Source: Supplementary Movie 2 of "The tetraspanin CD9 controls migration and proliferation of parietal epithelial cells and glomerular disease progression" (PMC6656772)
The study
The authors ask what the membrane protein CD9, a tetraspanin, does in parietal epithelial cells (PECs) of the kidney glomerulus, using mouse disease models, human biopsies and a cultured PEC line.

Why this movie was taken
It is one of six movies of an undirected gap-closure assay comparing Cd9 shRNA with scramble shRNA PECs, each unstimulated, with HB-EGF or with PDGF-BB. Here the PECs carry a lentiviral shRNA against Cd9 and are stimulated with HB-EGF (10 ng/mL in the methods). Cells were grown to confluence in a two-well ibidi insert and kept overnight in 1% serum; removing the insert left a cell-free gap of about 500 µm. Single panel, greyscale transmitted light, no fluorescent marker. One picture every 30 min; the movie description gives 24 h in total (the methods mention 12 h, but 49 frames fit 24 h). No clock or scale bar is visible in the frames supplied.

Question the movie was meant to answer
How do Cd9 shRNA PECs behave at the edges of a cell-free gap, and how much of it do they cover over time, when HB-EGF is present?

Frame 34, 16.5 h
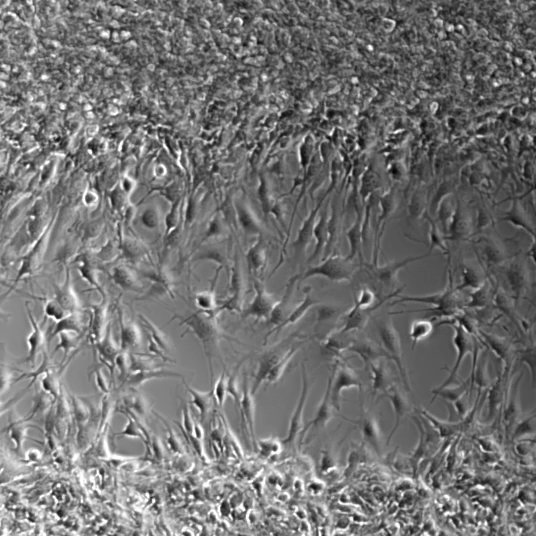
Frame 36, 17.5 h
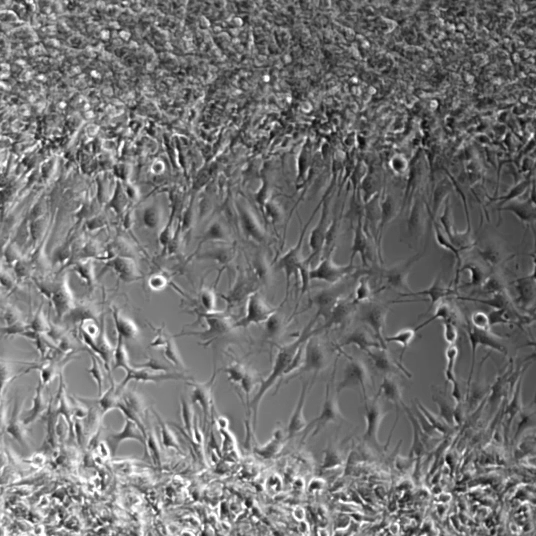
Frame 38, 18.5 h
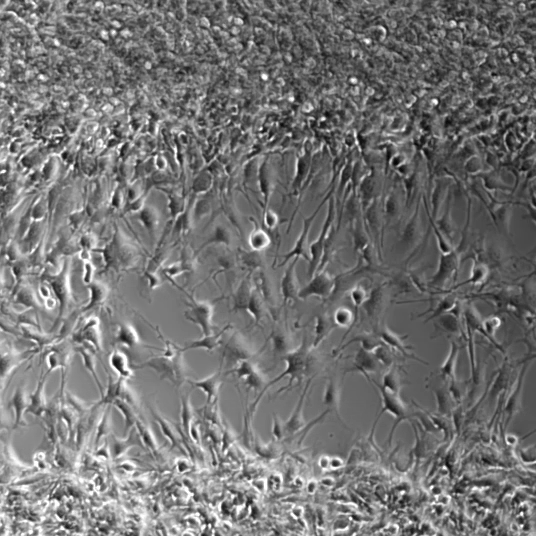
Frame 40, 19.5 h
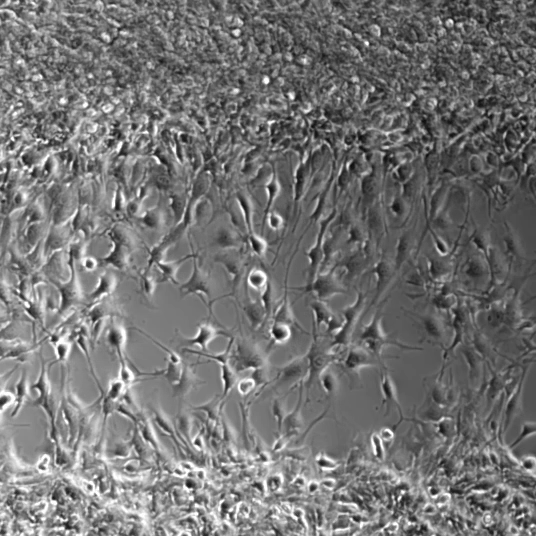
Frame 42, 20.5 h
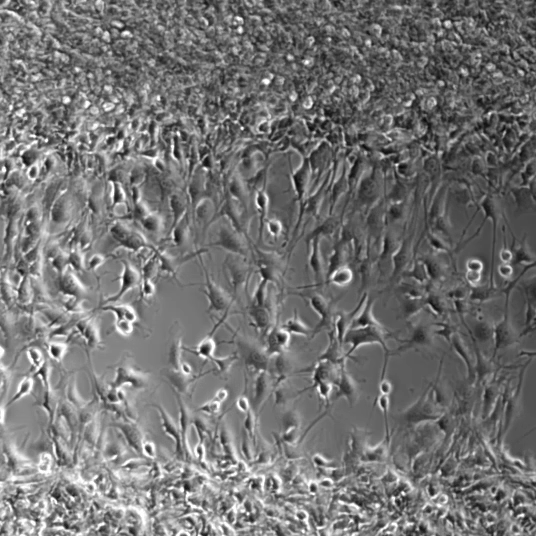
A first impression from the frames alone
Closure enters a steady state in which holes open, merge and fill at about equal rates. Seen: the pockets are not simply the last unfilled remnants. The central-left pocket enlarges up to about 20.5-21.0 h and then shrinks, smooth openings around an angular cell widen and later fill, and large pockets on the far right merge. Coverage in the notes stays near 87%. Inference: this resembles a balance between protrusive spreading and contractile retraction or mitotic rounding, so the end state could be set by adhesion versus tension and cell number rather than by migration speed. A single closure-rate value would miss it.

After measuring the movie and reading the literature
Holes keep opening in CD9-depleted cells after bridging
In one movie of kidney cells lacking most CD9, the bare patches left after the cells bridged a gap were not leftovers: for about five hours patches opened and filled at nearly equal rates; similar reopening was seen in the other two CD9-depleted movies and not detected in three control movies, and its cause was not tested.

What could not be tested comes first: I did not count cells in the gap, match density, measure force or see replicate fields. The cause is open, and the near-balance rests on one movie.

When Cd9-depleted parietal epithelial cells meet across the gap they form a loose net with islands of bare substrate. Are the islands slow leftovers, or are they remade?

In this movie they are remade. Open area drops about 5% of the gap per hour until 14.5 h, then is flat from 15.5 to 20.5 h at three of four settings. Over 16-22.5 h, 27.7% of the gap newly opened and 28.6% filled. Part is threshold flicker (the early moving edge scores 10.5%), so overlap is the safer measure: half of the 16 h open area is gone in an hour and 8% is open at 6.5 h, about chance, against 51% in the edge phase. Late open ground had mostly been covered before: 1.00, or about 0.8-0.9 under a stricter rule, but only 0.33-0.63 under the strictest. The central-left pocket roughly triples to 20.5 h, then shrinks.

'Steady state' is too strong. Over frames 33-46 open area falls about 0.2 %/h at four of four settings, and the quoted 87% coverage depends on threshold.

Across movies, patches reopen in three of three knockdown movies, two by measurement and one by eye, and in none of three scramble movies by mask. Balance appears in one of three: the basal knockdown closes on net and keeps some remnants (20% overlap). The mask nearly missed the PDGF-BB holes, so small scramble holes are not excluded.

On cause, new openings are no closer to rounded cells than chance in two of two movies, though filling is depleted near them; rounding may delay filling. Contractile retraction is possible from tethers and curved rims, but no force was measured. My preferred inference is too little cell area in the gap: the paper reports about half the spread area, poor adhesion, and less ITGB1 and pFAK. Against it, basal Ki67 does not differ and HB-EGF Ki67 is not plotted.

The paper plots total gap area to 12 h and concludes that knockdown cells migrate less; its 24 h source data were not available. Hole opening and healing is known in other monolayers (nearest; also 34), and CD9 silencing speeds closure in HaCaT cells. What remains new is modest: measured patch turnover, which a closure curve would hide, in CD9-depleted cells.

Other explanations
Probabilities are for contribution and may overlap.
(a) Contractile retraction or tension (active dewetting), first reader's idea: about 0.4. For: smooth concave rims, stretched tethers, reopening in the PDGF-BB knockdown movie. Against: no force or inhibitor data; curved rims occur at ordinary cell edges.
(b) Rounding (mitotic or other) opens holes: about 0.1 as main driver. New openings near rounded cells match a shifted-position null in 2 of 2 movies tested (main same frame 0.132 vs 0.143, p 0.67; before 0.108 vs 0.149; after 0.149 vs 0.136; basal 0.143 vs 0.171). Against my rejection: filling is depleted near rounded cells (one frame after 0.103 vs 0.144 and 0.084 vs 0.148), so rounding may delay filling; the pocket peak at f42 also falls in a period of many rounded cells. Rounded cells are at least as many in scramble movies, which stay closed.
(c) Slow shrinkage of never-filled remnants: <0.1 here (8% overlap at 6.5 h); partial in the basal knockdown movie (20%).
(d) Focus, drift or threshold artefact: <0.05 for turnover; real for absolute coverage and flux.
(e) Stationary end state set by adhesion versus tension: about 0.1; decline at 4 of 4 settings.
(f) HB-EGF-specific effect: about 0.15; only the flat plateau is particular to this movie, n=1.

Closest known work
Nearest: PMC13469578 (opened, passages), a model of spontaneous holes in confluent monolayers; holes are 'highly dynamical and can heal', transient or persistent; cites MDCK holes on soft gels. Same: holes open and heal. Differs: confluent cohesive sheets, simulation, no CD9.
PMC6656772 (opened): same movies; slower closure, poorer adhesion and spreading; no hole dynamics in the passages read.
PMC10008632 (opened, passages): contractile forces open holes in smooth muscle sheets; blebbistatin inhibits cluster formation. Differs: holes lead to clusters, at high density.
PMC3797697 (opened, passages): CD9 silencing speeds HaCaT scratch closure (>90% vs <60% at 36 h); opposite direction.
Abstract only: PMC8784505, PMC13404738.
Left as new: measured turnover of bare patches in bridged Cd9 shRNA PECs and its absence at that scale in scramble. No CD9 hole-turnover paper appeared in the searches, several of which returned off-topic hits.

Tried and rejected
Rounded-cell detector in a check failed (found almost none although rounded cells are visible); replaced in checks. Finer segmentation undersized pockets in dense sheets and was not used for hole conclusions; its bare-gap calibration printed nan in 5 of 6 movies. A check returned nothing and was rerun reduced. Drift correction not needed. Rounding as hole trigger not supported by the shifted-position test. Steady state to the end of the film rejected. Single coverage value rejected as threshold-dependent.

